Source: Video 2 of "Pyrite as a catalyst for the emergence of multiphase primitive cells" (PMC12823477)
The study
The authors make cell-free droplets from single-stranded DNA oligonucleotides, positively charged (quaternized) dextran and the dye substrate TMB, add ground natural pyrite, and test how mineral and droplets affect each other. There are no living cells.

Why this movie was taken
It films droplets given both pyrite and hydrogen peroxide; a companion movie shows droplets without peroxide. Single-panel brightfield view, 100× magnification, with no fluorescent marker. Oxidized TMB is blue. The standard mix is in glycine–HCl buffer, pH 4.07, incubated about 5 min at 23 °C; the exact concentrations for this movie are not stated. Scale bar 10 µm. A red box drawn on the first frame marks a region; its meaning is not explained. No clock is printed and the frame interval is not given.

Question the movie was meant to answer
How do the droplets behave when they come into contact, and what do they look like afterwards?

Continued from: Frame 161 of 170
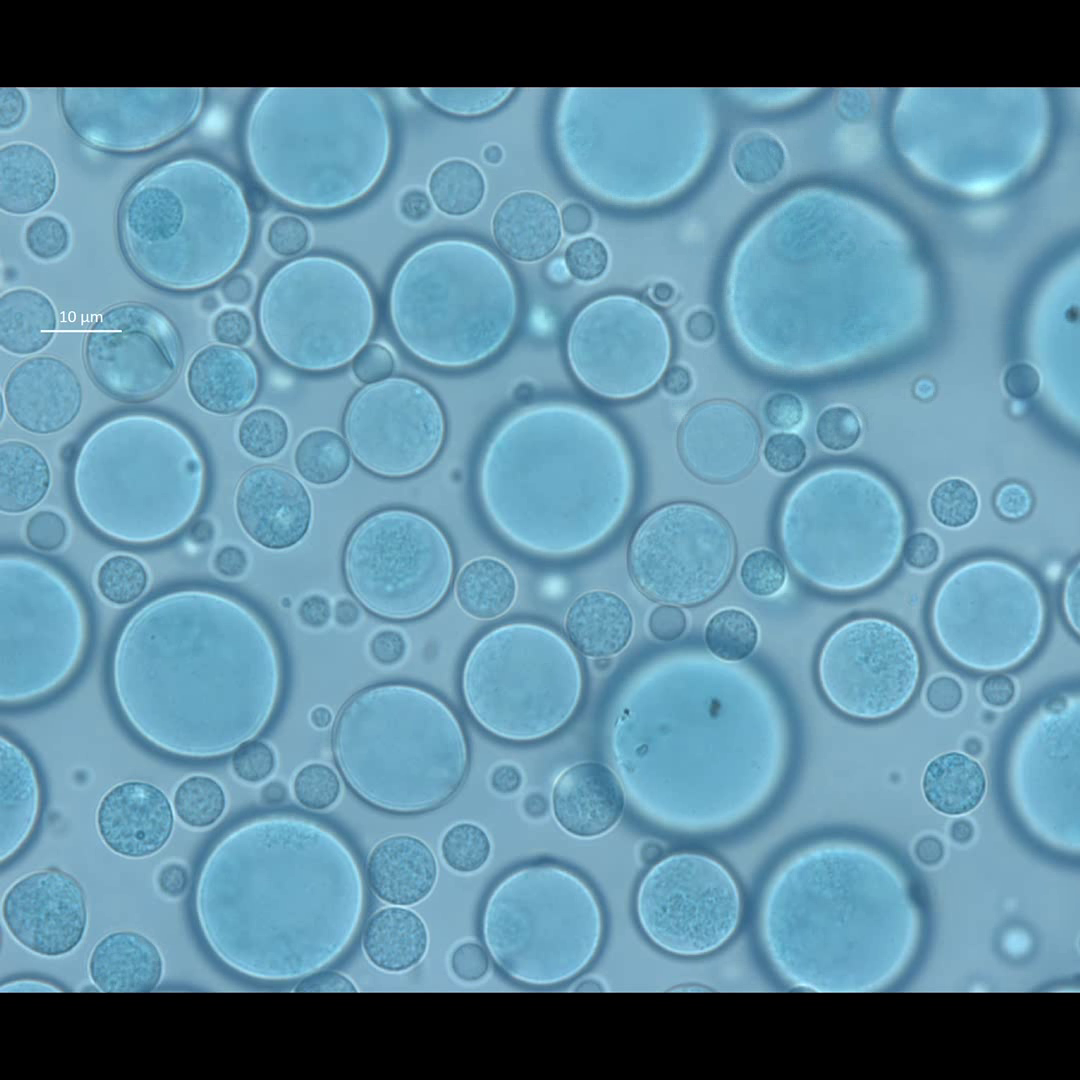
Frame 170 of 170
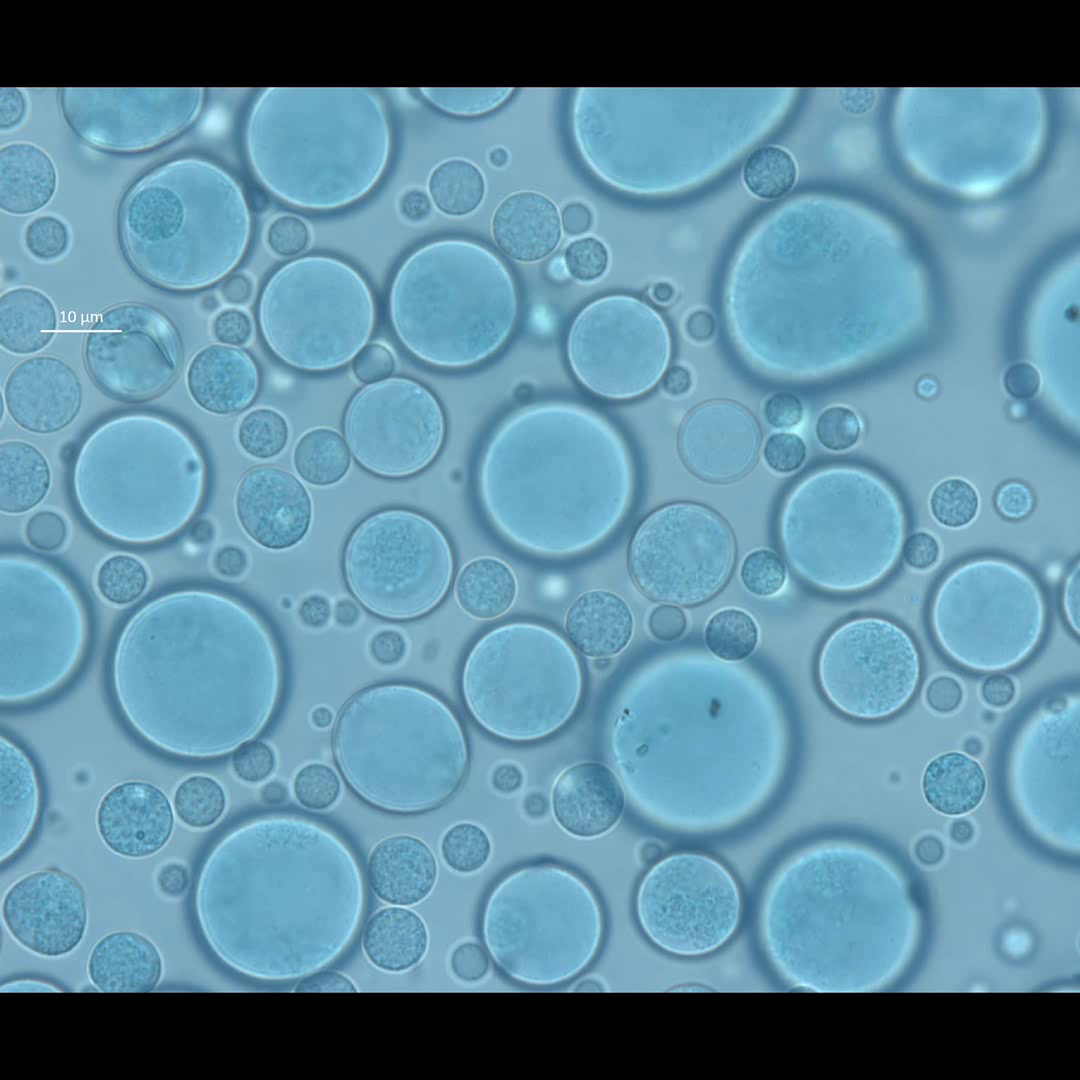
A large smooth droplet, about 21 µm across, coalesces with a partner mostly beyond the field edge, so fusion is still continuing as the movie ends. Both are separate through frame 165; from 166 one convex outline joins them with no boundary across it. Surface tension has already filled the neck and drawn in the first droplet's far side by about 2 µm. The small granular droplet beneath the junction is pushed about 2.5 µm toward the triangular body, probably by the filling neck, yet stays intact between the two.

The triangular body rounds a little further: its granular end sinks by about 1 µm and the opposite flank bulges by about as much, while the corner near the notch persists. Its core still shows as coarse, rounded patches, so its contents remain unmixed. The granular droplet that lost its bright spot widens to about 6.9 µm, roughly 18% more volume than before, which supports absorption of an overlying droplet. The boxed disc remains sharp.

Across the movie, contact often leads to fusion after an unpredictable delay. Droplets behave as viscous liquids, sharing surfaces quickly but leaving partly rounded bodies with unmixed interiors. This movie alone cannot judge peroxide's role.

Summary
DNA strands and positively charged dextran condense into membrane-free droplets that behave as viscous liquids. When the film between two droplets ruptures, surface tension joins and rounds them, opposed by viscosity. A small droplet fuses with a larger one at frame 6, and the pair is nearly spherical by frame 47. A second small droplet joins its partner at frame 76 but persists inside it as a granular disc to the end. At the field edge, a large droplet takes in a granular neighbour between frames 66 and 96.

Two large droplets fuse at frame 136. Their merged body fuses with a granular neighbour at frame 146 and probably absorbs small droplets by frames 141 and 161. It keeps rounding but still has a corner at frame 170. Another large pair joins at frame 166. Elsewhere a granular droplet grows from 6.6 to 6.9 µm as a bright spot over it vanishes at frame 161, probably another fusion. Most other neighbours stay separate, and the tint stays steady, so oxidized TMB shows no visible further build-up. The scene is refreshed only every fifth frame, so apparent halts between refreshes are held frames, and real times are unknown.

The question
Droplets in this mixture can fuse on contact, often after a delay. Joined outlines and inward-moving ends show this best at frames 136 and 146, with support from frames 6–11, 76–86 and 166. Afterwards, the first fused droplet is nearly round (frame 47), whereas later ones keep shoulders or corners. Granular contents remain unmixed as a sharp disc (frames 81–170) or a softer-edged core (frames 146–170).

The movie answers clearly for pairs that fuse. It answers only partly for those that stay apart, since depth hides whether they truly touch. In the companion movie without peroxide, untinted droplets containing dark grains also fuse: one pair joins at frame 21 and is round at frame 26. Peroxide is therefore not needed for fusion. Slower rounding and lasting unmixed contents may come with the oxidized mixture, but droplet size, magnification and frame interval are not matched.

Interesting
1. The small partners in both boxed fusions begin as bright, out-of-focus spots (frame 1), as does the spot lost at frame 161, whereas most in-focus neighbours stay apart. Another free spot sharpens steadily through the movie, as if moving into the focal plane. Free droplets arriving from another depth may fuse more readily than droplets held on the glass. Confidence is moderate; z-stacks and non-stick glass would test it.

2. Later fusions cluster: the merged pair at frame 136 gains neighbours by frames 141, 146 and 161, and the frame 166 fusion occurs nearby. Each relaxation may push surfaces or stir buffer into new contacts. Confidence is moderate that events cluster but low on cause, since two small partners also vanish far away (frames 156 and 161); compare event spacing with chance across many fields.

3. Small droplets are often granular and large ones smooth, and one granular disc stays sharp while another core has a ragged edge. Droplets without peroxide look clear inside, though at lower magnification. Granular material may be a condensed phase linked to oxidized TMB, or trapped dilute pockets. Confidence is high that the difference within this movie exists but low on its nature; matched magnification, labelled DNA and dextran, and photobleaching recovery would test it.

